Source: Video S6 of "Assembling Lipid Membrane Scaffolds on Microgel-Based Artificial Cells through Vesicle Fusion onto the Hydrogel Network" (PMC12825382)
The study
The authors make alginate hydrogel beads about 100 µm across with a microfluidic chip, incubate them with lipid vesicles about 120 nm in diameter, and study the lipid coating that results. The system is synthetic: no living cells are filmed.

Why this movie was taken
It is one of the photobleaching experiments (FRAP) used to examine the physical state of the coating. The bead carries a coating made from DOTAP (positively charged lipid) and DOPE (neutral lipid) vesicles that extends only part of the way into the gel. Yellow shows fluorescently labelled lipid (probably rhodamine-PE at 0.3 mol %, the usual label in this paper); the alginate itself is not seen. A region of the coating is bleached with 100% laser power, and the bead is then followed by confocal microscopy. Single panel; the printed clock (read as h:min:s) runs from 00:00:00 to 00:04:50 over 30 frames, about 10 s apart. Scale bar 20 µm.

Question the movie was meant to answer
What happens to the fluorescence in the bleached region over time, and is it the same at different depths of the coating?

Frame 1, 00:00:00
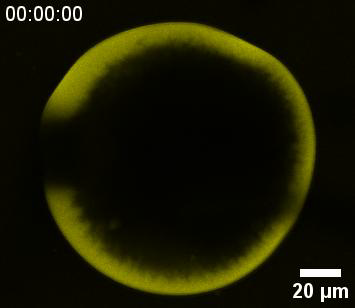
The alginate bead is a negatively charged polymer mesh, and its carboxylates probably hold the cationic DOTAP/DOPE vesicles by electrostatic attraction as they enter from outside. Lipid has filled only an outer shell, roughly 8 to 16 µm deep on a bead about 135 µm across, and the core is almost free of labelled lipid. The shell's inner border is ragged and its depth varies around the bead, which suggests that lipid advanced unevenly through the gel before being captured.

The laser has already destroyed the label across the full depth of the shell. A stretch about 35 µm long keeps only about 3% of the brightness of its flanks, and its edges are already graded, so the gap spans about 45 µm at half brightness. The lipid itself is presumably still there, only dark. Bright coating flanks the gap on both sides, so unbleached lipid is available to move in along the shell.

DOTAP and DOPE both have unsaturated oleoyl chains, and membranes made of them are normally fluid at room temperature. Recovery therefore tests connectivity: labelled lipid can spread into the gap if the bilayers are continuous, whereas separate vesicles trapped in the mesh would keep it dark. Because the bleach spans surface and interior, the two depths can be compared directly. One frame cannot yet tell these apart.

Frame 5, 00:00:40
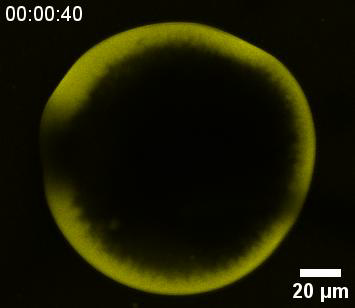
Labelled lipid is moving along the coating into the bleached stretch, so at least part of the membrane is fluid and connected over micrometres. The bleach edges have softened from gradients about 15 µm long to about 20 µm. The flanking coating next to the gap has dimmed by about 5% while the gap edges brightened, as expected if bright and bleached lipids are exchanging places. Dye recovery in place or new vesicles arriving from the medium would not readily explain that dimming. The ragged inner border of the shell has hardly changed, so lipids are probably diffusing through a coating held in place by the alginate.

The slight edge softening suggests an in-plane diffusion coefficient of only about 0.3 µm²/s, while filling the middle this fast by in-plane spread alone would need about 1 µm²/s. Either is slow to ordinary for a fluid bilayer: free vesicles of related lipids give about 1 µm²/s (PMC7322398) and a continuous bilayer on another hydrogel about 4 µm²/s (PMC10530932). Tortuous paths through the mesh may contribute.

Depth is starting to matter: mid-gap coating in the outer few micrometres has reached about 8% of its flanks, against about 5% at 10 to 14 µm, where almost nothing happened in the first 20 s. Surface membrane may be better connected, or a little label may reach it from the medium; deeper lipid may simply need longer.

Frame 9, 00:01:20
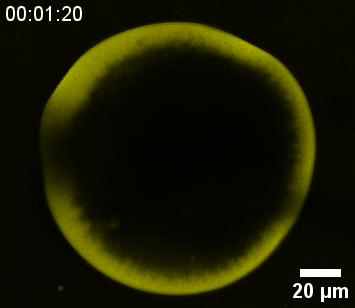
Labelled lipid keeps spreading along the coating, and the bleached stretch now carries a dim but continuous bridge, with mid-gap coating at about 12 to 15% of its flanks. The gap edges brighten first and the midpoint stays darkest, as expected for diffusion along the shell rather than uniform dye recovery or vesicles landing from the medium. The flanks in this plane, however, have lost much less label than the gap has gained, so part of the supply probably comes through coating above and below the plane. In-plane spread alone would need about 1 µm²/s to fill the middle this fast. Much of the lipid could therefore be mobile even though recovery looks modest.

The bridge has also thickened inward, and the deep coating has nearly made up its early delay, so the dark interior was partly a matter of time. Signal still fades toward the core, but it does so in the flanks as well, which fits sparser membrane at depth. The flanks' ragged inner border has advanced by only about 0.1 to 0.3 µm, far too little to account for the refilling.

A bright speck, probably a vesicle cluster, drifts past the bead in the medium at about 1 µm/s and moves away from it without joining the coating. The coating sits in a gently flowing suspension, but this lipid does not feed the gap.

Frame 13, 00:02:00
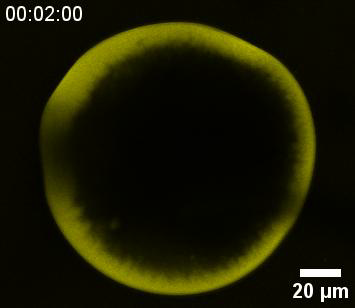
Labelled lipid continues to diffuse into the bleached stretch. The bridge across it brightens at an almost constant rate, by 6 or 7 percentage points in 40 s, to about 20% of the flank level, and the gradients on either side grow longer and shallower while the midpoint remains darkest. In-plane spread at about 1 µm²/s would give this level, so there is still no need to invoke a large immobile fraction, though the recovery is too incomplete to exclude one.

The deeper coating is taking part too: the refilled band now spans about 11 µm, close to the depth of the neighbouring shell, with no sharply separate dark layer beneath the surface. Measured against the flanks at the same depth, outer and deeper coating stand within a few points of each other. This weakens the idea that only surface membrane is connected, and the fainter deep signal at mid-gap now looks more like lower lipid content than slower exchange. The flanks' inner border has moved only a few tenths of a micrometre, so the alginate probably holds the membrane network while individual lipids move through it.

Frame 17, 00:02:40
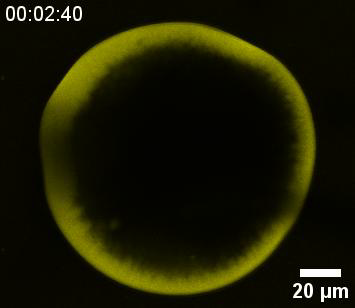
Labelled lipid keeps moving into the bleached stretch, and the contrast between gap and flanks falls slowly and steadily. The midpoint reaches about 28% of the flanks, still the darkest part, and gains about as much in these 40 s as in the previous 40 s. In-plane spread from two flanks should by now be slowing, and at 1 µm²/s would give about 26%.

The source of the lipid matters here. The flanking coating has dimmed beside the gap, but its total loss in this plane is only a small fraction of what the gap has gained. Most of the label has therefore probably entered through coating above and below the optical plane, which makes in-plane diffusion seem faster than it is.

Outer and deeper coating have now recovered to the same fraction of their own flanks, 26 to 28% down to about 14 µm, so the deep part has made up its early delay. This supports connected, fluid membrane at both depths; the inward fading at mid-gap mirrors that of the flanks. The outer coating far from the bleach stays equally bright, so imaging causes little dye loss. The innermost coating there has brightened by roughly 10%, probably because lipid is still creeping slowly into the gel all around the bead.

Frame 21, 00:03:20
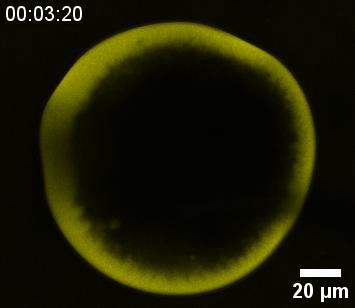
Labelled lipid is still entering the bleached stretch, and the mid-gap coating gains another 6 to 7 percentage points, reaching about 32 to 35% of the flanks with no sudden step. The near-constant pace does not suggest trapped lipid; in-plane diffusion alone would already be slowing, so lipid arriving from outside the plane probably keeps the gain steady.

The inner part at mid-gap still looks dimmest, but compared with the flanks at the same depth it has recovered as far as the outer part. The deeper membrane there therefore probably holds less lipid rather than exchanging more slowly, although the absence of a pre-bleach frame keeps this provisional.

The teeth beside the gap and a small lipid speck within the gel keep their places along the bead, so bead rotation cannot explain the refilling. The shell's inner border as a whole has crept roughly half a micrometre toward the core, on the unbleached side too. Lipid exchange through the coating is thus fast compared with its slow advance into the alginate.

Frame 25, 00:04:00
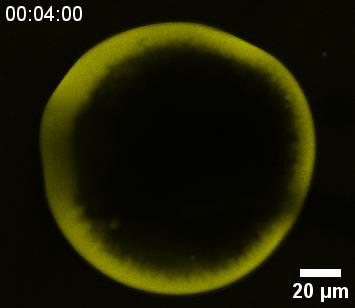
Labelled lipid is still moving into the bleached stretch, which evens out steadily with no sign of a plateau. The mid-gap coating has risen another 6 points or so in 40 s, to roughly 40% of the flanks, and remains the darkest part. A modest immobile fraction still cannot be excluded.

Signal at mid-gap now extends about 14 µm inward, nearly the depth of the adjacent shell, and falls off mainly near the inner border. Relative to the flanks at each depth, coating 10 to 14 µm deep has recovered at least as much (about 43%) as the outer coating (about 41%). This argues against a disconnected deep layer and leaves lower lipid content as the likelier reason for its dimness. Some of the deep gain may come from the slow inward creep of lipid seen all around the shell.

A faint speck, probably a vesicle or aggregate, appears in the medium on the far side of the bead. None is seen joining the gap, which fills smoothly, so exchange through connected coating remains the better explanation.

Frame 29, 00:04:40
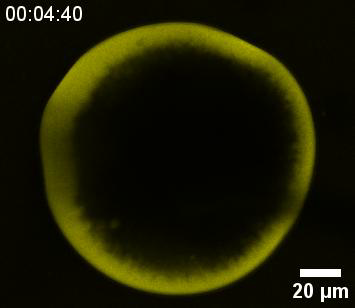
Labelled lipid is still exchanging through the coating, and the bleached stretch evens out further without reaching a plateau. Over these 40 s the outer mid-gap coating gains about 5 percentage points, slightly less than before, and the deeper coating about 7, both well above the frame-to-frame noise. They stand at about 45% and 50% of their flanks, so the movie gives no sign that lipid has stopped entering.

Both depths have recovered substantially, so the membrane is probably fluid and connected through most of the shell. The inner mid-gap coating remains darker in absolute terms because the shell holds less labelled lipid at that depth. Without a pre-bleach frame or a plateau, the immobile fraction cannot be settled.

The speck in the medium drifts about 30 µm alongside the bead, probably carried by gentle flow, and dims without joining the coating. The speck within the gel keeps its place. The shell's inner border has crept up to about 1 µm inward around the whole bead, while the bead outline has moved by 0.2 µm or less; lipid is probably still penetrating, though a slight focus shift could add to this.

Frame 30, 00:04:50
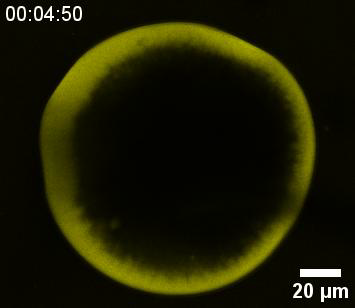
The coating looks almost unchanged over these last 10 s, yet the mid-gap brightness has risen by about another 2 percentage points, so exchange has not stopped. The bleached stretch ends the movie continuous but still clearly dimmer than its flanks, at about 45 to 52% of them depending on depth, with smooth gradients on both sides.

Over the whole recording, labelled lipid refilled the gap through most of the shell's depth, edges ahead of the middle. This points to fluid membrane connected over tens of micrometres, probably fused or linked vesicles held by the alginate, rather than isolated trapped vesicles. The deeper coating started later, then recovered at least as far as the outer coating when each is compared with its own flanks; its lower brightness mainly reflects less labelled lipid. Any immobile fraction remains unmeasured.

The speck in the medium has moved about 7 µm farther along the bead and stays separate from the coating.

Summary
The coating behaves as a membrane held in place by the alginate bead, while individual lipids move through it. Cationic DOTAP probably binds the gel's carboxylates, keeping lipid in an outer shell roughly 8 to 16 µm deep. At 00:00:00 a stretch about 35 µm long (45 µm at half brightness) had lost almost all its fluorescence through the shell's depth. By 00:00:40 labelled lipid was entering, and the flanks dimmed beside the gap as its edges brightened. A faint bridge crossed the gap by 00:01:20, and the band widened inward to about 11 µm by 00:02:00 and 14 µm by 00:04:00. The mid-gap coating then gained a steady 6 or 7 percentage points every 40 s, slowing only slightly in the outer layer at the end, and reached about half the flank level by 00:04:50. The flanks lost far less label than the gap gained, so much of the supply probably came through coating above and below the imaged plane. In-plane diffusion is therefore uncertain: edge softening suggests about 0.3 µm²/s, and the mid-gap filling about 1 µm²/s if out-of-plane supply is ignored.

Lipid also seems to be still penetrating the gel: the inner border crept roughly 0.5 to 1 µm toward the core all around the bead. This resembles the pace in the study's penetration movies (about 4 µm in 40 min in one bead) and is too slow to explain the refilling, although a small focus shift may contribute.

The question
Fluorescence clearly returns to the bleached region, edges ahead of the middle and without reaching a plateau (compare 00:00:00, 00:01:20, 00:02:40 and 00:04:50). Of the study's two bleaching movies of thin coatings, one refills similarly, and in the other the gap keeps sharp edges and stays dark, rising only slightly over the same time. If the same dye and bleach were used, that speaks against dye recovery or vesicle deposition as the main cause here.

Recovery is similar at different depths, after a short delay inside. At 00:00:40 mid-gap coating stood at 8% of its flanks in the outer layer (2 to 6 µm) and 5% at 10 to 14 µm; by 00:02:40 both were at 28%, and at 00:04:50 at 47% and 52%. The inner part looks dimmer mainly because the shell holds less labelled lipid there. The late deep gain may include slow penetration, there is no pre-bleach frame for normalising each depth, and the recording ends before a plateau, so any immobile fraction is unknown.

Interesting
1. The refilled stretch has a smoother inner border than the toothed coating on its lower flank (00:04:50). The teeth there may be poorly connected dead ends that stayed dark, or the border may always have been smooth. Confidence is low; pre-bleach images and bleaching single teeth would test it.

2. The shell is about twice as deep on the side near the bleach as on the opposite side (about 14 against 7 to 8 µm). Gel density, charge or vesicle supply may differ around the bead. The difference is clear in this plane, but its cause is a guess and an off-centre optical section could contribute. Z-stacks with labelled alginate, and beads mixed during incubation, would test it.

3. A lipid speck inside the gel, separate from the shell in this plane, keeps its place throughout. It may be a trapped vesicle cluster or the tip of a strand running out of plane. Its immobility is clear, its identity uncertain. Bleaching it alone would help: recovery would indicate a connection to other membrane, and continued darkness would suggest isolation.

